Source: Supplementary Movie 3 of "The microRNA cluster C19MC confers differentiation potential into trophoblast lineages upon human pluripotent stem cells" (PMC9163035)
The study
The authors derive trophoblast stem-like (hTSL) cells from naïve and from primed human embryonic stem (hES) cells, compare them with human trophoblast stem (hTS) cells, and study the epigenetic control of trophoblast potential.

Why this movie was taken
It is part of the test of differentiation capacity. It shows line hTSLprimed#1, made by treating primed hES cells with BMP4 for three days and then growing them in hTS medium. Here the cells were seeded on collagen IV in EVT medium, used to induce extravillous cytotrophoblast (EVT)-like cells (NRG1, A83-01, Y-27632, KSR, with 2% Matrigel added after seeding). By the protocol, on day 3 the medium is replaced with one lacking NRG1 and with 0.5% Matrigel. Companion movies show hTS and naïve-derived hTSL cells. Single phase-contrast panel, no fluorescent marker. The printed clock gives time after seeding, 24 to 120 h; frames are probably about 1 h apart (inferred from the frame count). Scale bar 300 µm.

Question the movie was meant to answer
How do the number, shape and behaviour of these cells change over time in EVT medium?

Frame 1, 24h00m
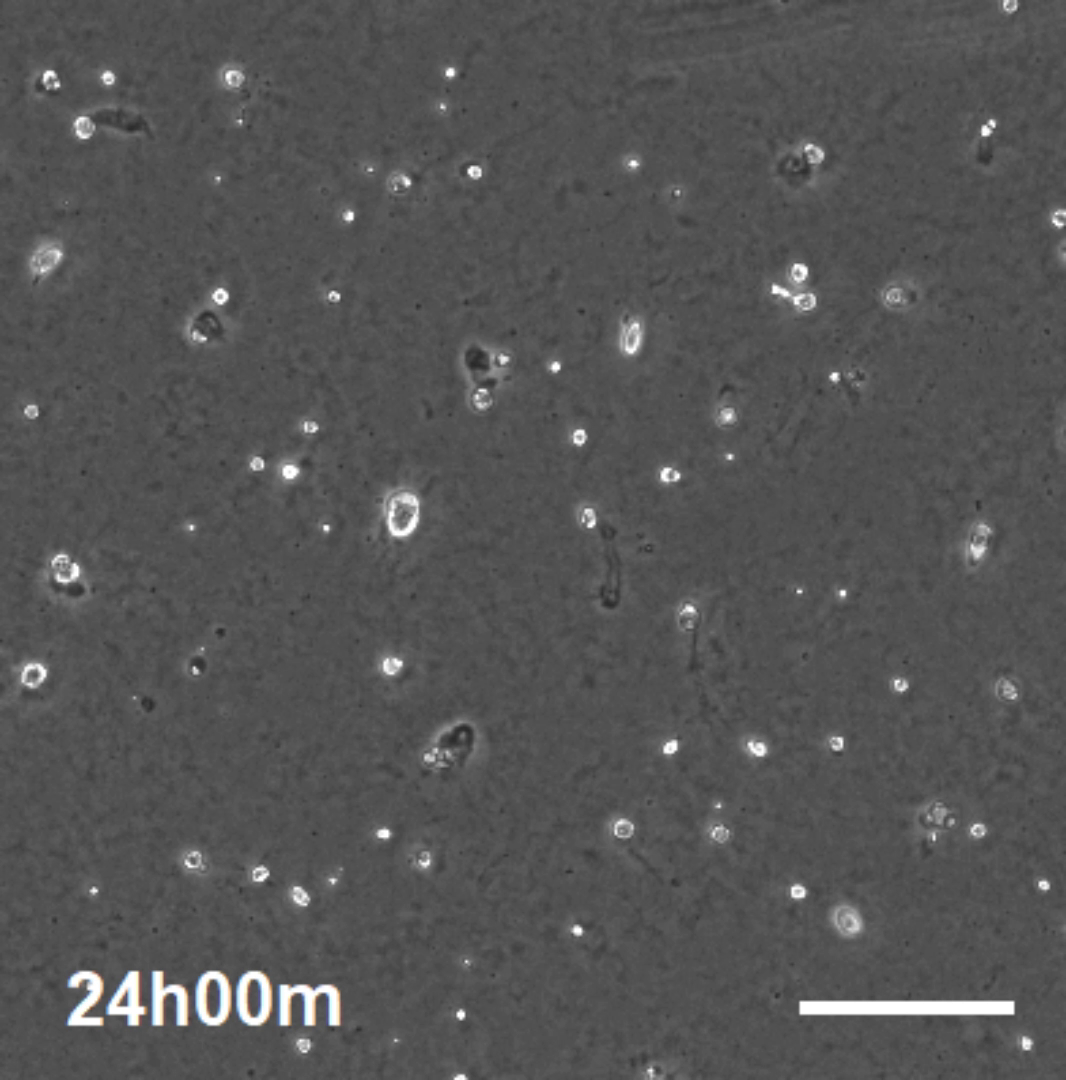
Extravillous trophoblasts are the placental cells that leave the anchoring villi, lose epithelial contacts and invade the maternal decidua. In cultured human trophoblast stem cells, EVT medium imitates that switch: NRG1 signals through ErbB3/ErbB2, A83-01 blocks TGF-β/activin receptors, Y-27632 inhibits ROCK and so limits contractility and death after dissociation, and collagen IV with Matrigel laminin supplies integrin ligands. From other work, competent cells proliferate and scatter as elongated, mesenchymal-like cells over about a week. The movie asks whether primed-derived hTSL cells can do the same.

At 24 h the population is sparse and poorly established on the matrix. Nearly all cells are single or in twos and threes, with no epithelial colonies, and most remain rounded and phase-bright, meaning thick and weakly spread. The many small, very bright bodies, roughly 15–20 µm or less, are probably dying cells, apoptotic fragments or cells that never attached. A few larger oval cells about 50–60 µm long look attached. Flat dark shapes, some elongated to about 100 µm, lie beside several bright bodies; they could be thin spread cells, but without a visible cell body they could equally be tracks or hollows left in the matrix. Shape alone cannot show EVT identity. The hTS and naïve-derived companion cultures are also mostly rounded at 24 h, so this state is not yet failure; recovery would appear as spreading, migration and division.

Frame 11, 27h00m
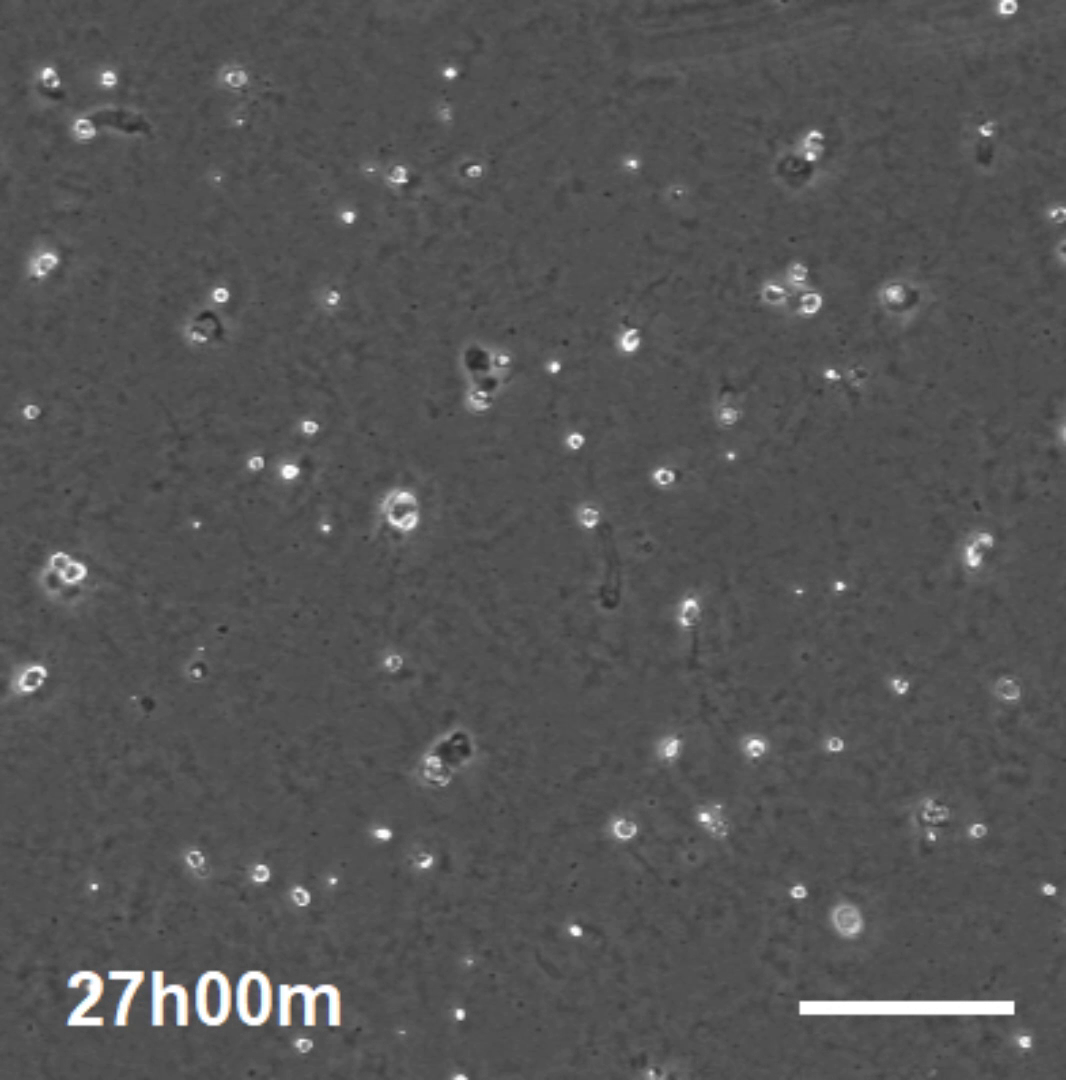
The cells are not yet establishing themselves: over three hours they change shape in place, but almost none travels a cell length, and no lasting sheet-like spreading or new contact-forming colony appears. Several of the larger oval cells, the best candidates for attached survivors, lose extension instead. One shrinks from an oval about 55 µm long to a compact bright body near 30 µm, and others become shorter or lobed, consistent with retraction, blebbing or early death. Another rounded cell enlarges and dims at 25 h, then contracts again, so it is alive enough to remodel but does not hold its adhesion. One small cluster resolves into more distinct lobes, which could be division, blebbing or cells shifting.

Most dark shapes stay nearly fixed beside bright bodies, as tracks or hollows in the matrix would, so they add little evidence of spreading. Body number is roughly unchanged, giving no sign of net proliferation.

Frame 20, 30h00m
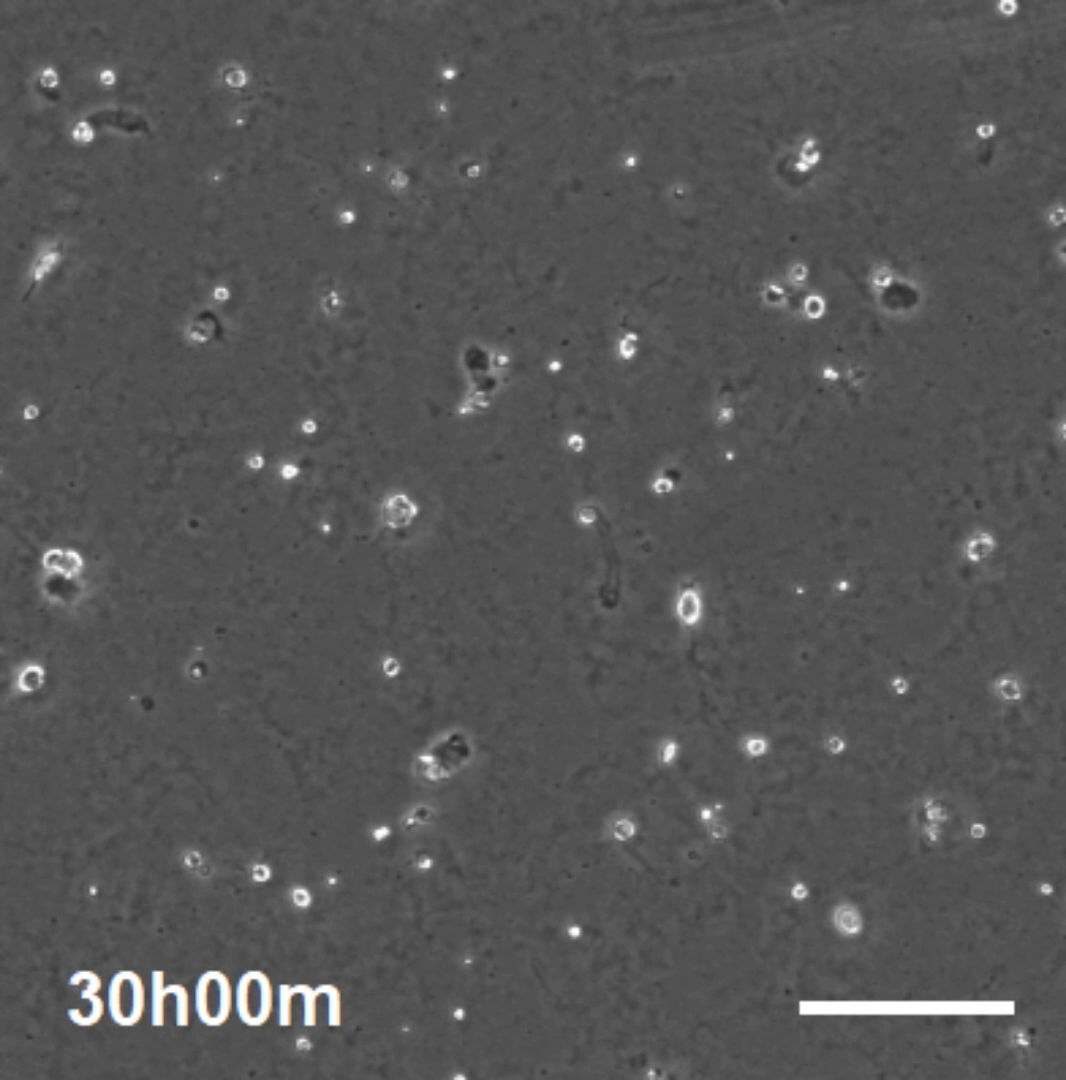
A small subset of the cells is now engaging the matrix, while most of the population remains rounded and nearly stationary. One compact cell near the edge of the field stretches within an hour or so into a spindle about 90 µm long with a thin tail and is still extended at 30 h, the clearest sustained polarization so far. Low ROCK activity probably helps by letting protrusions extend and tails persist, but one spindle is not evidence of EVT fate. In the small cluster beside a dark patch, the lobes extend, then shorten as a separate body appears about 65 µm away in the final hour. This is probably a cell leaving the cluster, though division or passive detachment is possible.

Some cells shift and expose new dark patches where they had sat: beside the upper-right cell a patch grows from almost nothing to roughly 550 µm², about the cell's own footprint, in three hours. The cell has therefore probably displaced or altered the matrix beneath it, which favours an imprint or track over a second, flat cell. There is no clear net growth.

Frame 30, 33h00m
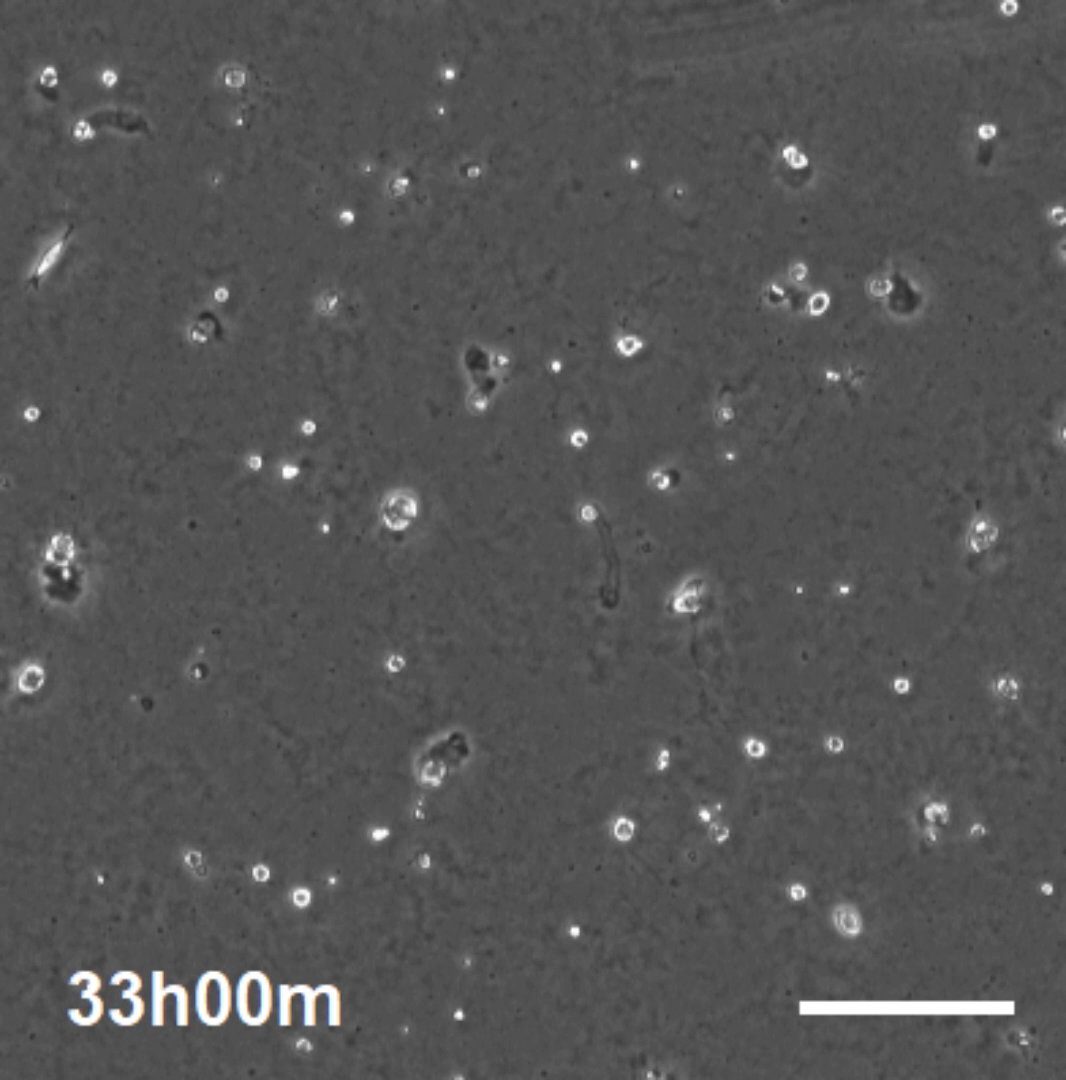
The one cell that polarized earlier has stabilized its attachment. Near the edge of the field, it refines from an irregular spindle into a smooth bipolar one about 100 µm long, tapering at both ends, while barely translocating. It is therefore probably anchored at opposite poles, with adhesion and cytoskeletal tension aligned between them, rather than crawling. Spindle form fits EVT-like behaviour but does not establish identity.

The large oval cell near the centre rounds up over the first two hours, then broadens into a dimmer, irregular, granular body about 60 µm across. That could be renewed spreading, blebbing or an unresolved division; no two daughters are visible.

Beside the lower dark patch, the body I took for a departing cell dwindles to a small remnant, so it was more likely a shed fragment or dying cell. Most other cells stay rounded and in place, with no clear net growth. One dark patch changes outline, so its neighbour may be deforming the matrix, or a thin cell may lie there after all.

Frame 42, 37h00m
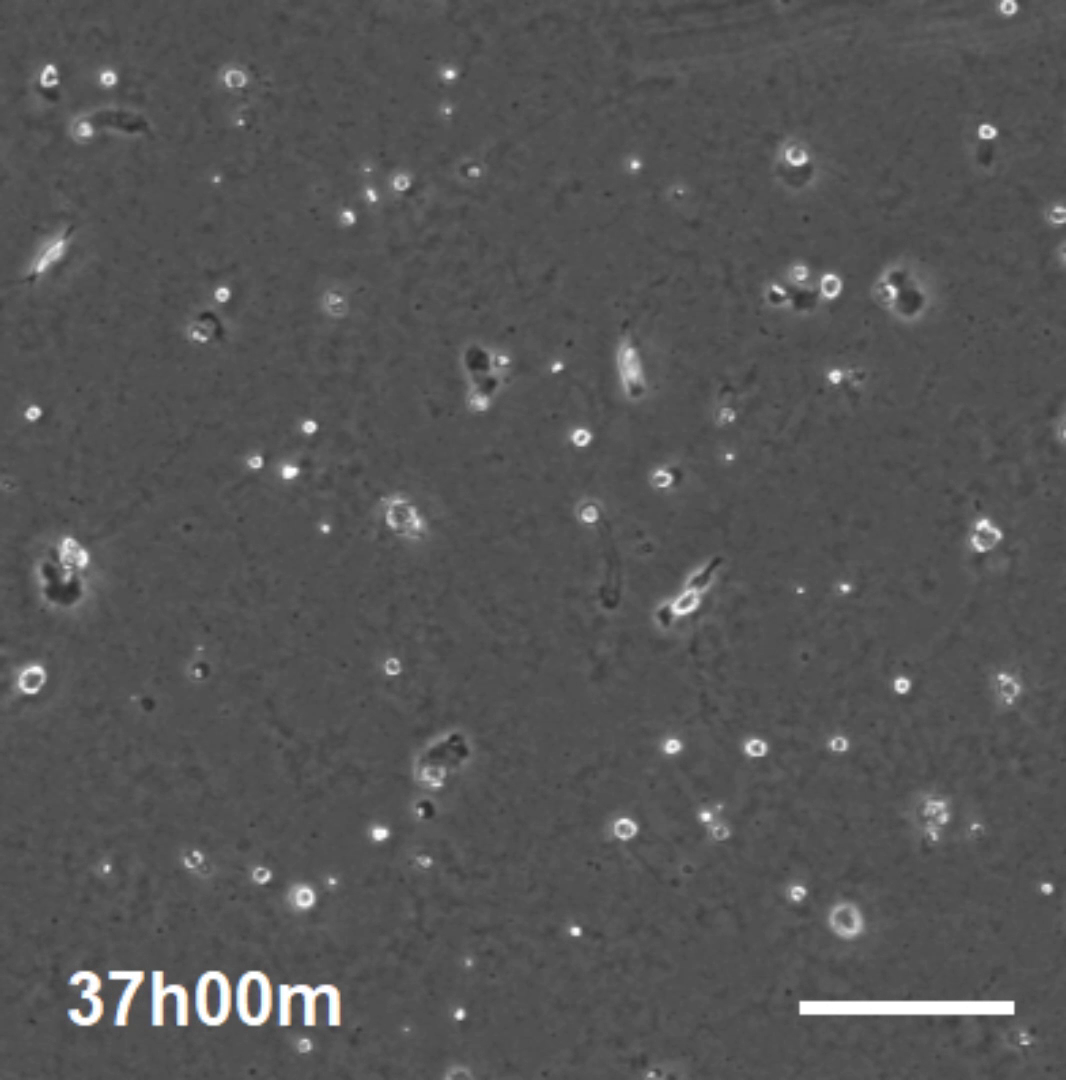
Two more cells are now converting from rounded to polarized, so matrix engagement is spreading beyond the first spindle, though still in a small minority. The large granular cell right of centre, whose fate I left open, pushes out pointed processes from opposite ends within an hour, then extends them until it spans about 130 µm around a still-thick body. This favours renewed spreading over blebbing or division. Above it, a compact round cell becomes oval by 35 h and spreads into a roughly 100 µm elongated cell over the next two hours. Both lengthen far more than they travel, so they are probably building adhesions at opposite poles, with ROCK inhibition letting the processes persist.

The edge spindle holds its attachment, so polarization can last. The large cell left of centre develops an irregular margin, either protrusion or blebbing. Most others stay round; one body yields a small separate piece, more likely a fragment than a daughter. Cell number shows no clear growth.

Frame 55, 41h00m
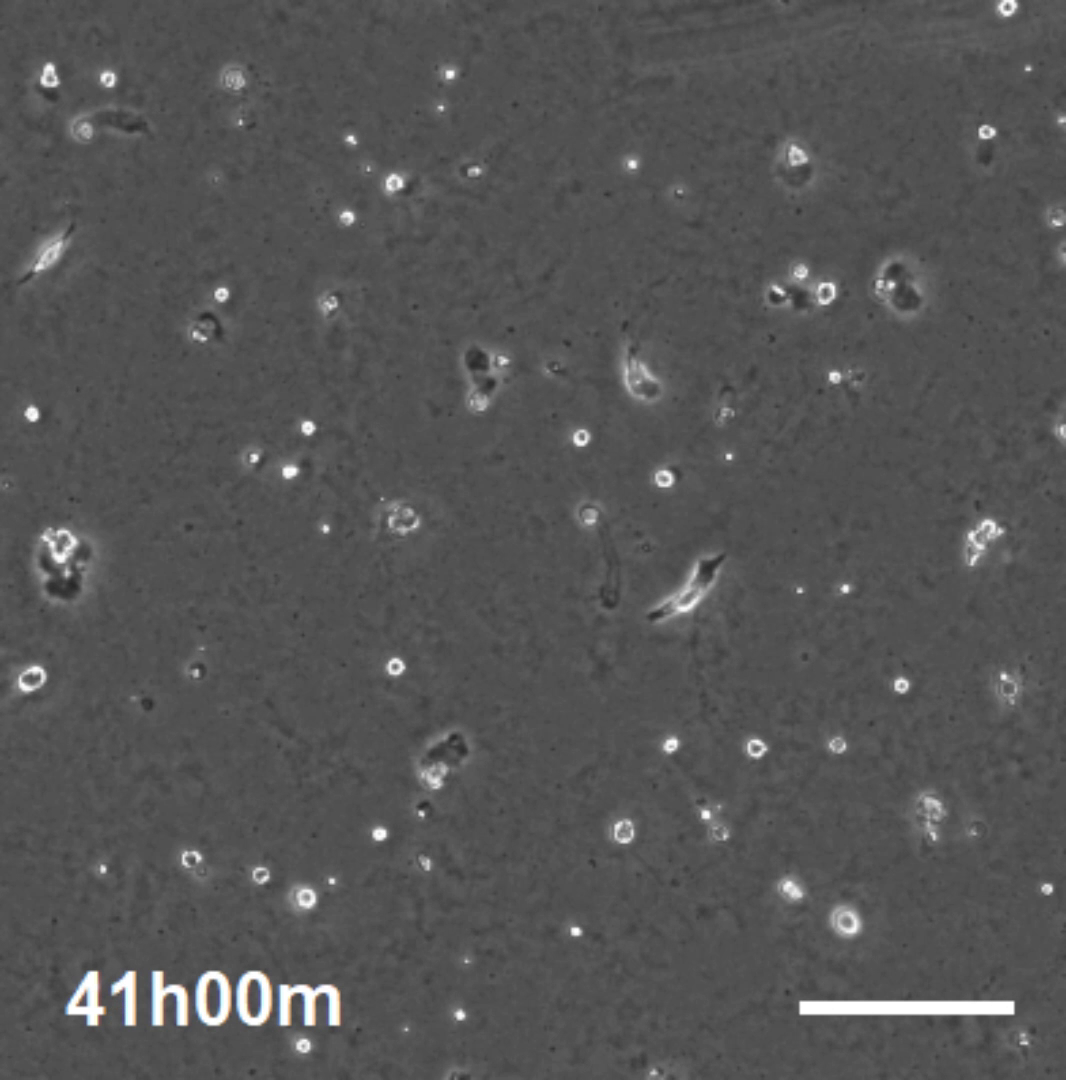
The polarized minority is strengthening its attachment without recruiting a clear new member. The spindle right of centre lengthens slightly to about 145 µm as its thick body thins and one end broadens, so more of the cell is now on the matrix. The cell above it changes from roughly bipolar to teardrop-shaped, with a narrow tail and a broader, flatter end that advances about 20 µm. This is probably early front-rear polarity, but the tail stays anchored and there is little migration. The edge spindle persists.

Beside the upper-right dark patch, a cell reaches about 60 µm toward its neighbours at 38 h and pulls back by 40 h. It is alive and can protrude, but its adhesions probably fail to mature.

Other cells remain unstable: the lobed body near the right edge becomes ragged, suggesting blebbing more than spreading, and the large cell left of centre fails to extend. One lower-right body becomes two-lobed; division remains possible. Net growth is still absent.

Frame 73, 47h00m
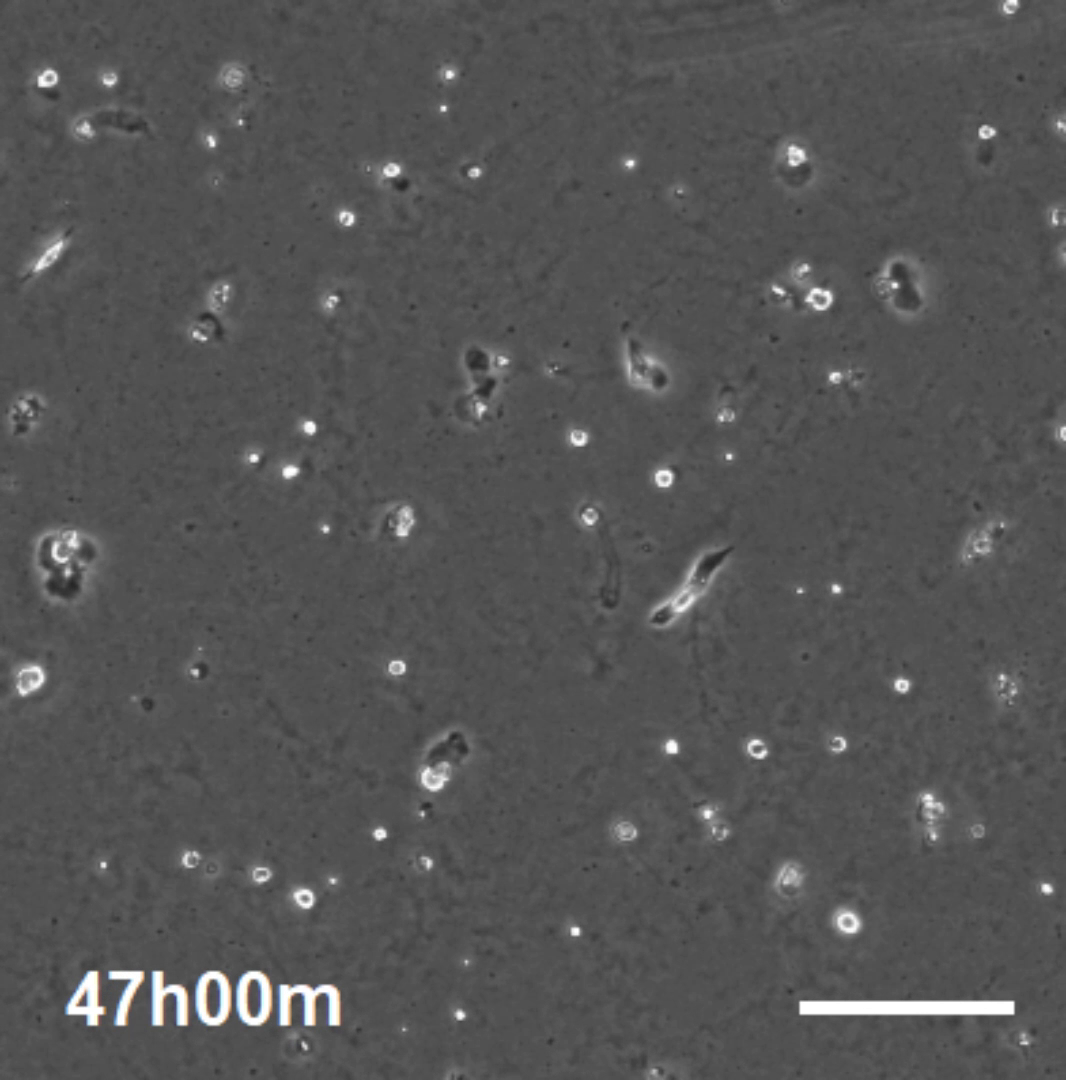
Death and adhesion now separate the population more clearly: several compact cells break down while the few spread cells hold on. Near the left edge, a round cell about 18 µm across stays compact until 46 h, then within an hour becomes a ragged, granular cluster about 50 µm wide. A round cell below and right of the edge spindle dims and turns granular over the last two hours. Such abrupt loss of a smooth, refractile outline suggests apoptotic blebbing or membrane failure, though shape alone cannot say which. The lobed body near the right edge also fades into granules, supporting the blebbing reading. The two-lobed lower-right body becomes one broad granular body, which weakens the division reading.

The spindle right of centre reaches its greatest length, about 170–175 µm with pointed tips at both ends, at 44–45 h. By 46 h its lower tip has drawn in and become blunt, leaving the cell near 160 µm at 47 h, so that pole has begun to lose its attachment while the broad upper end holds. The teardrop cell thickens around 43 h, then flattens again with little net travel, so its adhesions remodel without sustained migration. The edge spindle persists, slightly slimmer. No clear division or net growth appears.

